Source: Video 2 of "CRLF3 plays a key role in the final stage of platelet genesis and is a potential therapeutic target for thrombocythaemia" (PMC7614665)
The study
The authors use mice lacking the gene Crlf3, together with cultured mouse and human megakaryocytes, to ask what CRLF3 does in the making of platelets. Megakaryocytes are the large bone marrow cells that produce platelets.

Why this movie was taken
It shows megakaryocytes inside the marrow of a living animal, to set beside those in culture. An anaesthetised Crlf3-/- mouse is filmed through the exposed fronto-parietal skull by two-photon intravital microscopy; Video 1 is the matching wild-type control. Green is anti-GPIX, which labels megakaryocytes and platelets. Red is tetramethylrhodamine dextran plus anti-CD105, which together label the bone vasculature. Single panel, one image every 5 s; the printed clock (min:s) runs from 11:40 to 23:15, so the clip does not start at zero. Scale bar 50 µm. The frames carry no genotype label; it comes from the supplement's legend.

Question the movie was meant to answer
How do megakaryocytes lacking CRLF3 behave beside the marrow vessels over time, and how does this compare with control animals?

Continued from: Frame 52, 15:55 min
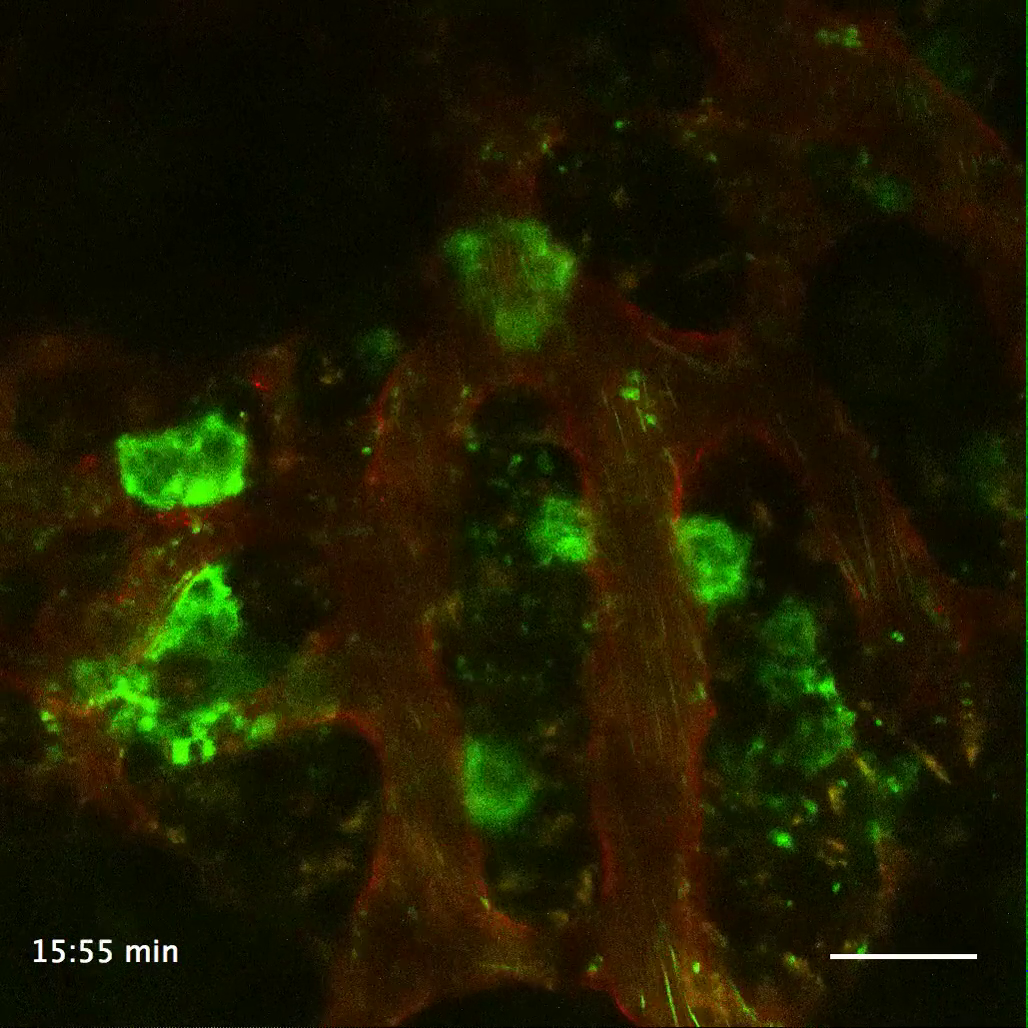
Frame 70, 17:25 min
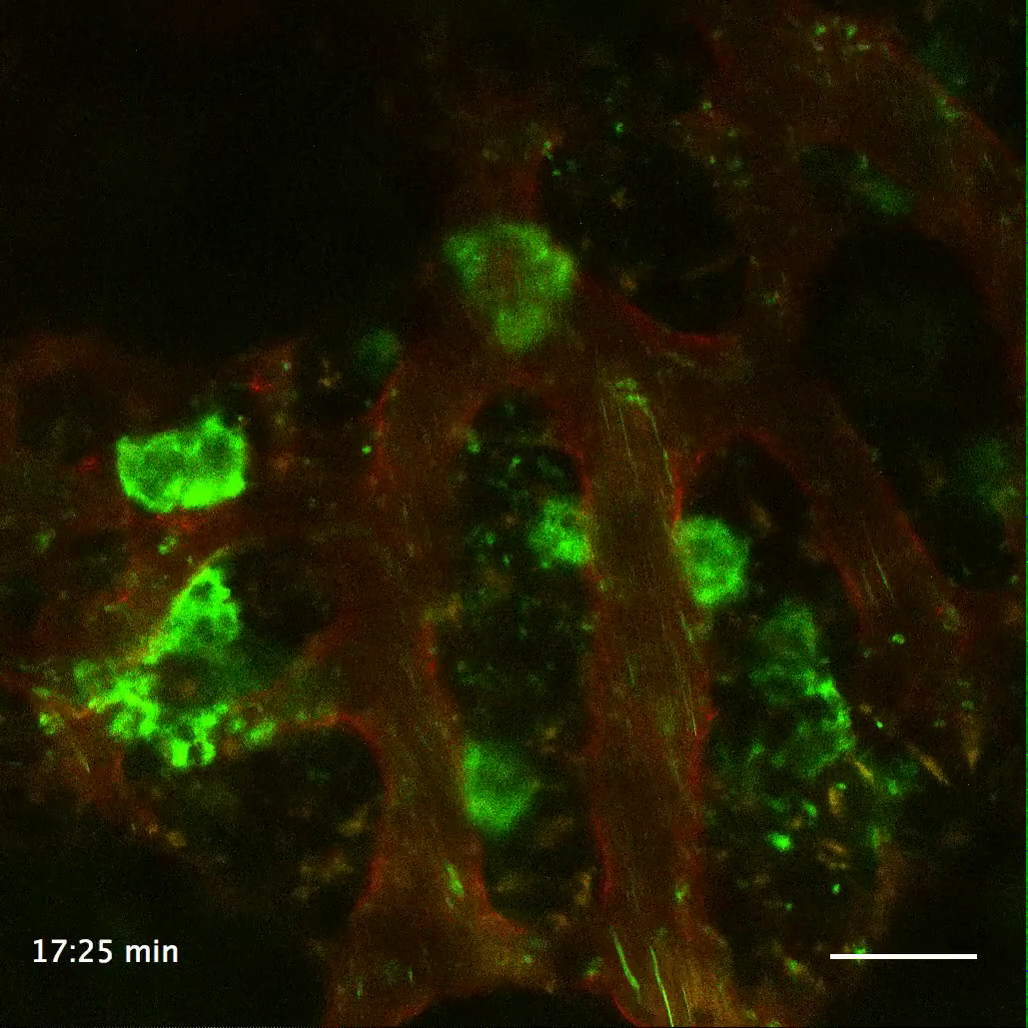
The Crlf3-/- megakaryocytes stay intact and anchored beside flowing blood for another 90 seconds, this time with the tissue depth nearly steady, so their stillness is more convincing. The round cell, the lobed cell above the fork, the cell above the left branch and those flanking the right sinusoid all keep their outlines, and none visibly extends or sheds a process.

The large megakaryocyte, or pair, on the left branch keeps its two blocky lower bodies in place throughout. They are therefore probably lobes or attached fragments rather than passing platelets, and they show no clear progress toward release. A thin GPIX-positive line along its sloping flank also persists beside the vessel, more like a cell margin pressed against endothelium than a growing proplatelet. Only small particles at its outer end vary.

Platelets continue to turn over: compact bodies low in the left sinusoid come and go, while streaks in the right one show sustained flow. Nearly six minutes without visible release still cannot establish a defect without the control.

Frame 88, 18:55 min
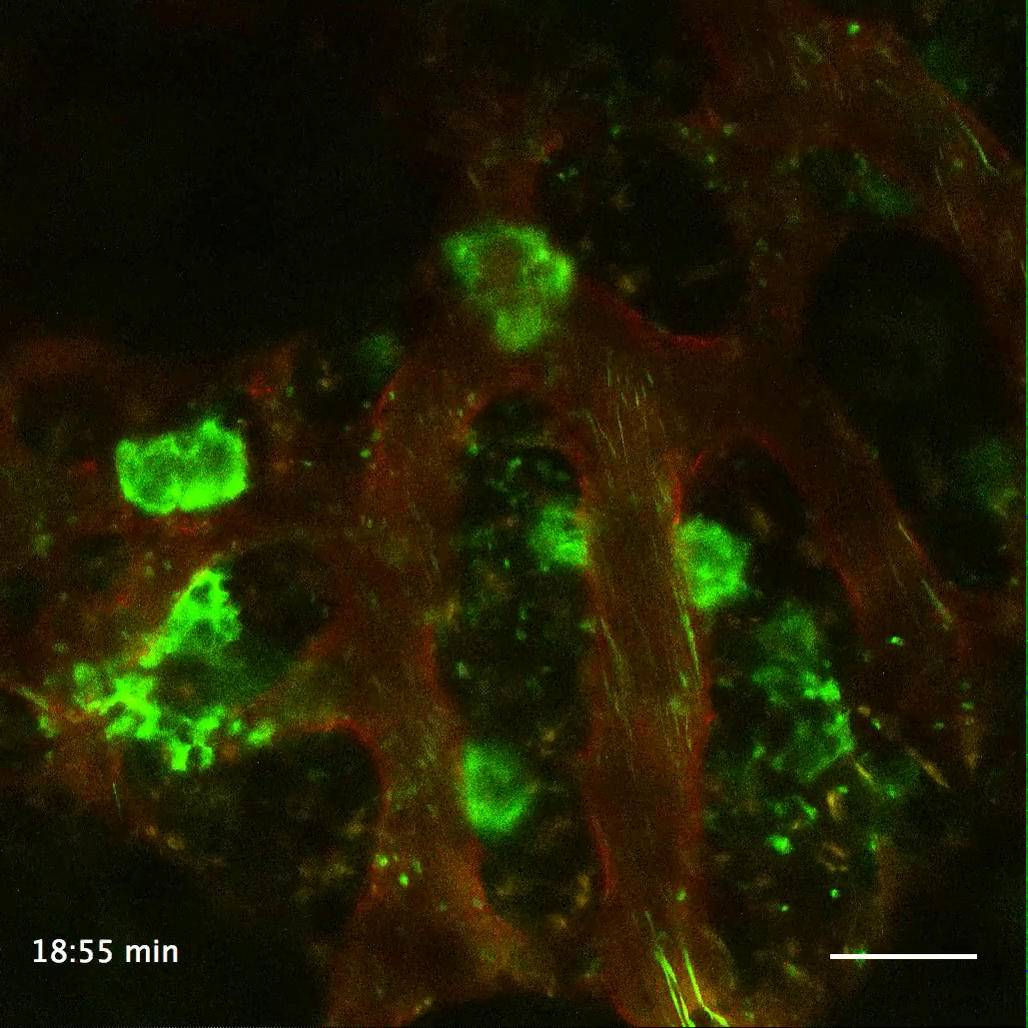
The Crlf3-/- megakaryocytes remain anchored for another 90 seconds, with no visible proplatelet growth or release. The round cell regains its bright GPIX-positive rim around a darker interior while the lobed cell above the fork sharpens. Two distant cells changing together suggests that the tissue is drifting partly back in depth, not that either cell is remodelling.

The large megakaryocyte, or pair, on the left branch keeps its overall form and the separate clumps along its lower edge. Its two blocky bodies hold their place but look narrower and more irregular by the end. This could be slow surface remodelling, but the depth change explains it equally well, and neither body is seen to leave.

Beside its outer end, thin GPIX-positive streaks appear and vanish along the vessel, without a visible shaft to the cell. They are probably passing platelets, which strengthens that reading of the variable beads there. Compact bodies low in the left sinusoid also keep being replaced, so circulation continues past these quiet cells.

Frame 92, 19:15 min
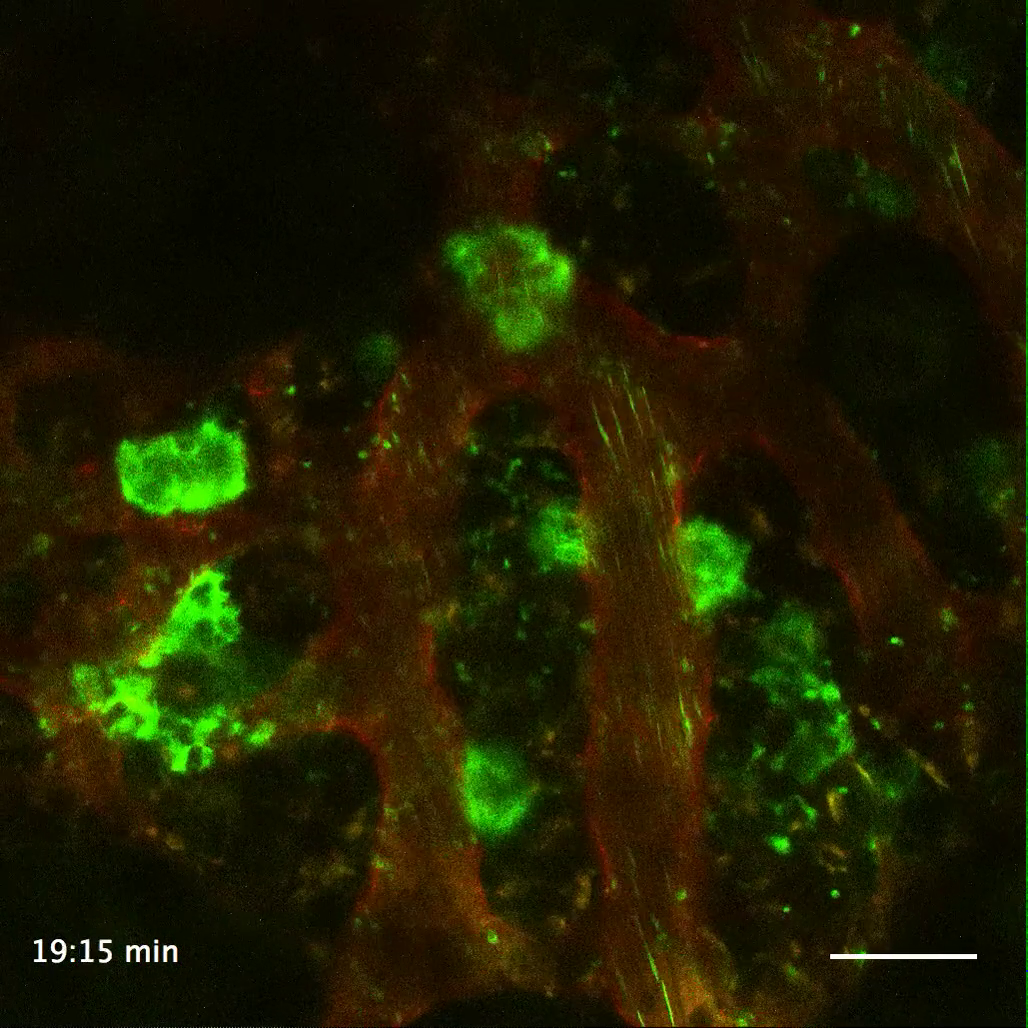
The Crlf3-/- megakaryocytes still show no proplatelet growth or release over these 20 seconds, and with the depth almost steady the comparison is clean. The large cell, or pair, on the left branch keeps each clump along its lower edge, including the two narrowed blocky bodies. Their irregular shape is therefore stable at this depth, and fragmentation is not under way at a visible rate.

Platelets supply the change. The streaks at that cell's outer end are gone within about 10 seconds, and others cross the vessel below around 19:05 and vanish, too brief for an anchored proplatelet. Long, bright, slightly curved GPIX-positive threads low in the right sinusoid shorten, break into compact bodies and give way to a single streak. They are probably platelets or larger fragments in transit; no source cell is visible.

Platelet streaks also cross the lobed cell above the fork, one at 19:05 and two at 19:15, as others have done since this deeper section came into view. The dextran signal at its centre is now as bright as in the left sinusoid. Blood therefore passes through, over or under that cell, which may wrap around the lumen or bulge into it, although depth blur could overlay the two.

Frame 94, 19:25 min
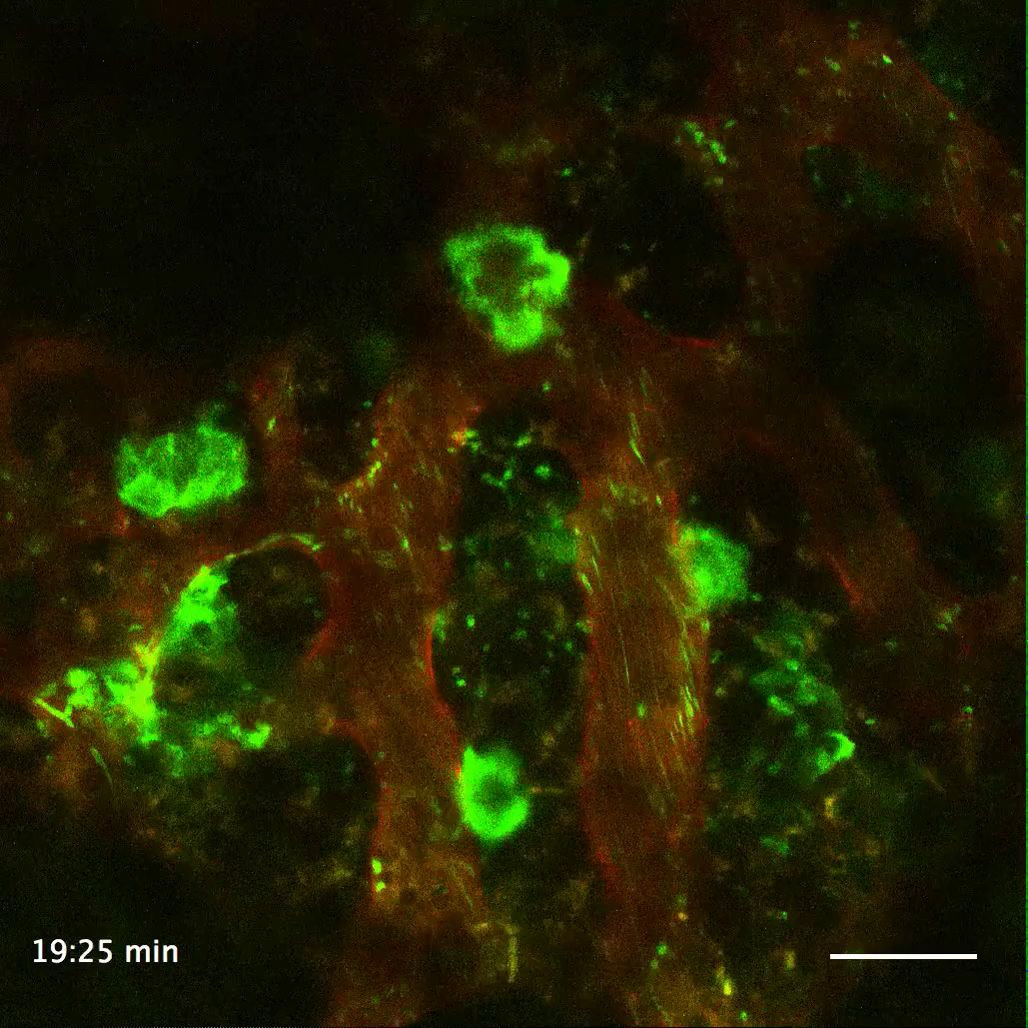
The large Crlf3-/- megakaryocyte, or pair, on the left branch again shows the thin GPIX-positive strand, running about 30-35 µm from its upper tip along the vessel wall toward the main sinusoid. The strand is only a faint trace at 19:20 and complete by 19:25, too fast for proplatelet growth. The tissue has probably moved back toward its original depth: the round and lobed cells regain sharp rims around dark interiors, while the cap against the right sinusoid fades.

The strand returns on the path and at nearly the length it had before 14:05, after more than five minutes. That makes it a lasting process of this cell, probably a proplatelet or a thin cell margin lying on the endothelium, and leaves a chance file of platelets unlikely. Over that time it has not clearly grown.

The blocky lower bodies fade with the same shift, so their loss is not evidence of release. Bright angled rods at the cell's outer end may be platelets, fragments or process tips.

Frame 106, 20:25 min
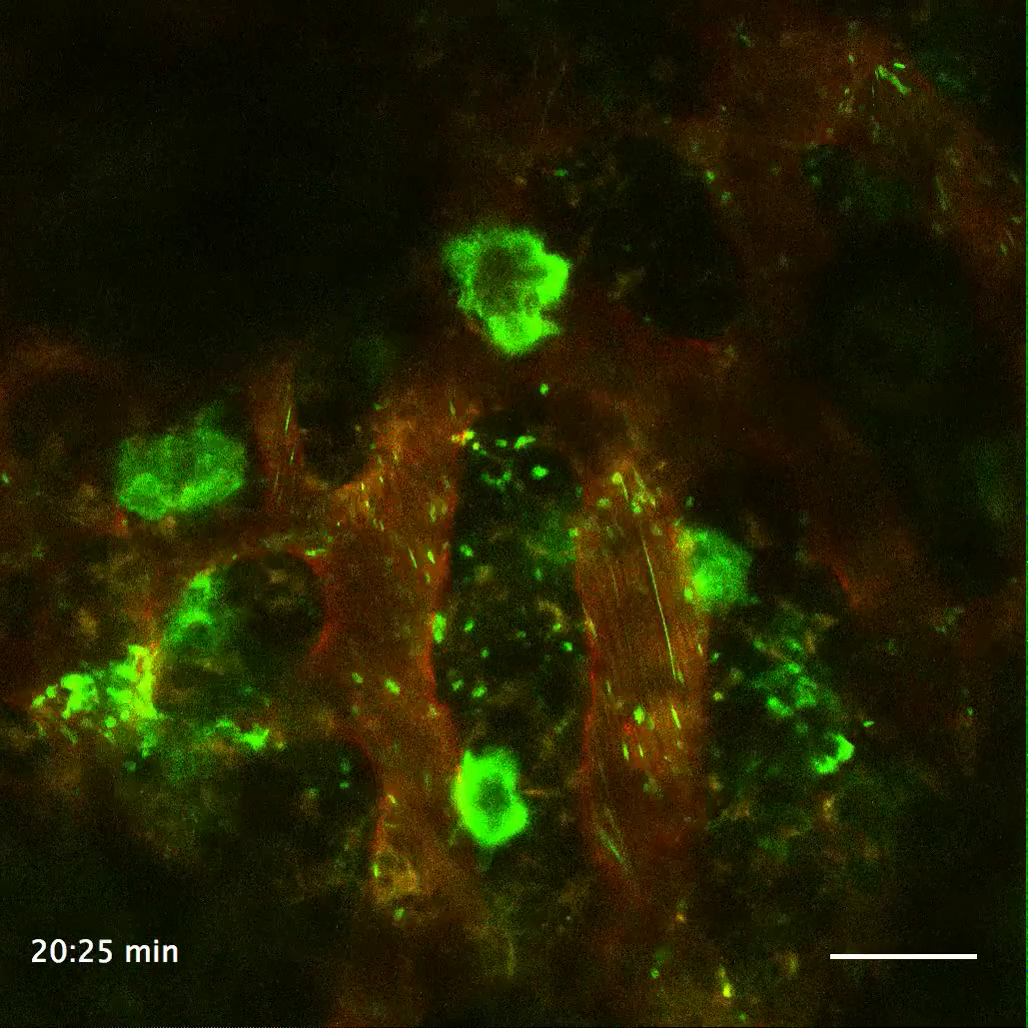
The large Crlf3-/- megakaryocyte, or pair, on the left branch now has a strand that behaves like a proplatelet in the stream. Its outer part lies on the wall at 19:25, lifts off around 19:40, lies back at 19:50 and by 20:20 stands straight out across the mouth of the branch, while a compact body on the wall beside it stays put. Swellings along the strand move a few micrometres away from the cell in this minute. Platelets in the main sinusoid are replaced between frames, so this slow creep belongs to a flexible, attached structure, or less probably to platelets crawling in file. Its reach has so far grown little.

By 20:25 the strand is faint and broken, but the cell above the branch dims too and small bodies between the main vessels sharpen. A new depth shift therefore explains its fading better than release.

The rods at the cell's outer end vanish within 10 seconds, yet similar ones reappear at the same place at 19:40, 20:00, 20:10 and 20:20. They may be platelets or fragments passing in turn, or a process tip swinging in and out of the section. That end finally looks beaded, with pieces about 3 µm wide; early fragmentation, attached platelets and sectioned lobes all remain possible. The round and lobed cells remain intact.

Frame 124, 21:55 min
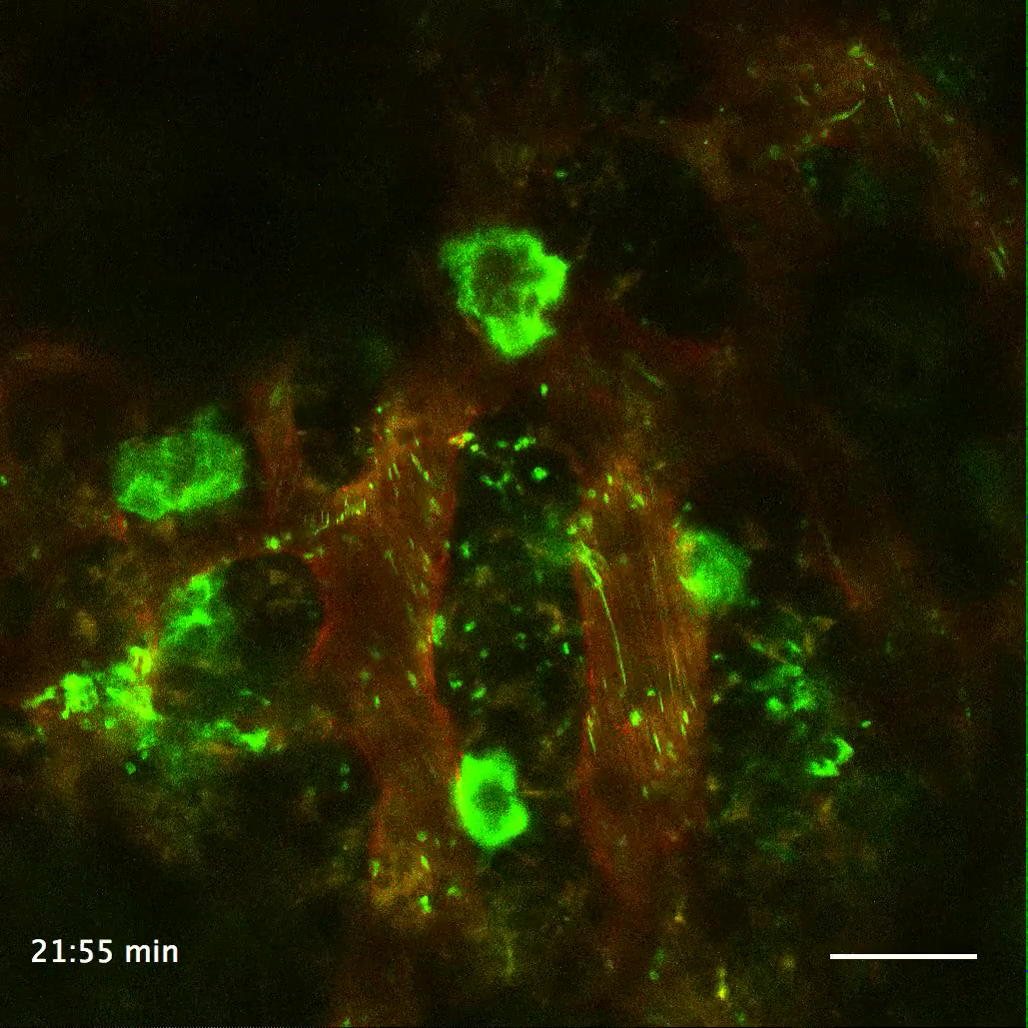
The large Crlf3-/- megakaryocyte, or pair, on the left branch is probably extending a proplatelet. Near-steady depth makes this a fair comparison: the round cell, the lobed cell and the one above the left branch keep their outlines, and the large cell keeps its bulk. Its thread, however, now crosses the mouth of the branch toward the main sinusoid, and its outer end moves from about 35 to 45 µm away from the cell. Swellings along it travel outward at roughly 10 µm per minute, far slower than the platelets that change place between frames. Short dashes around the outer end are probably platelets joining the main stream there, so part of the line may still be platelets.

Small beads near the cell's opposite, outer end clear, leaving a more compact, tapered tip, so they were probably passing or loosely attached platelets.

In the right sinusoid, GPIX-positive bodies gather from 21:50 beside the cell cap, as they did near 13:55, and at 21:55 a thread roughly 50 µm long trails from them into the lumen. It could be a proplatelet or fragment trailing in the flow, but it may equally be platelet streaks overlying that cell. Whether it stays attached will help decide.

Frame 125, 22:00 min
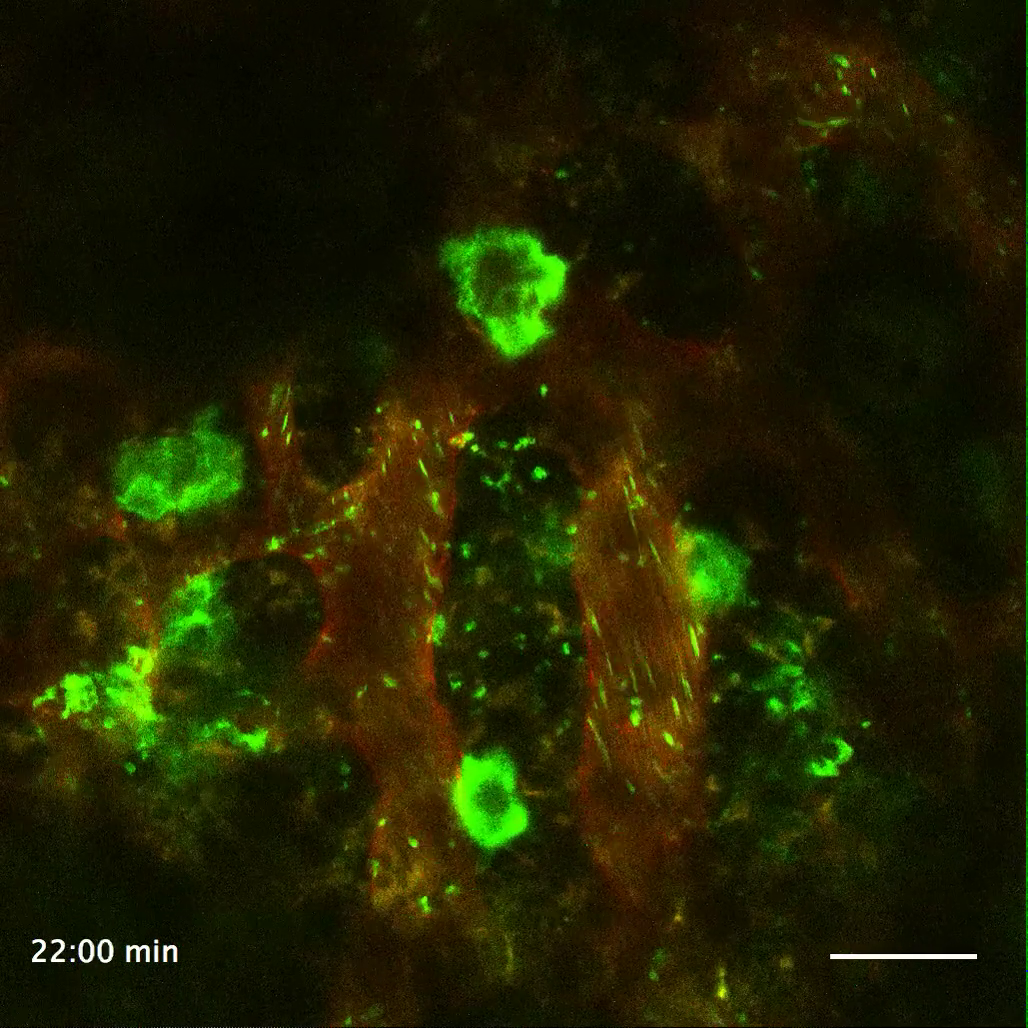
The thread in the right sinusoid was most likely carried off by the flow. It is gone within 5 seconds, along with its clumped end at the wall, while the round cell, the lobed cell and the cell cap beside it look unchanged, so a depth shift does not explain the loss. It was therefore not a stably anchored proplatelet. It may have been a large megakaryocyte fragment passing through, or platelets drawn out by movement during the scan, which would exaggerate its length. A proplatelet that had just detached cannot be excluded, but the cap shows no lasting stalk and no loss of bulk.

Many short GPIX-positive streaks now run along the same vessel, so flow remains brisk. One compact body low in mid-vessel keeps its place among them, which supports platelets or fragments being held there.

The thread at the left branch behaves quite differently. It keeps its line across the branch mouth over the same 5 seconds, and a bright swelling on it, about 17 µm from the cell, holds its position. The large megakaryocyte, or pair, keeps its bulk. This persistence is what an attached process should show.

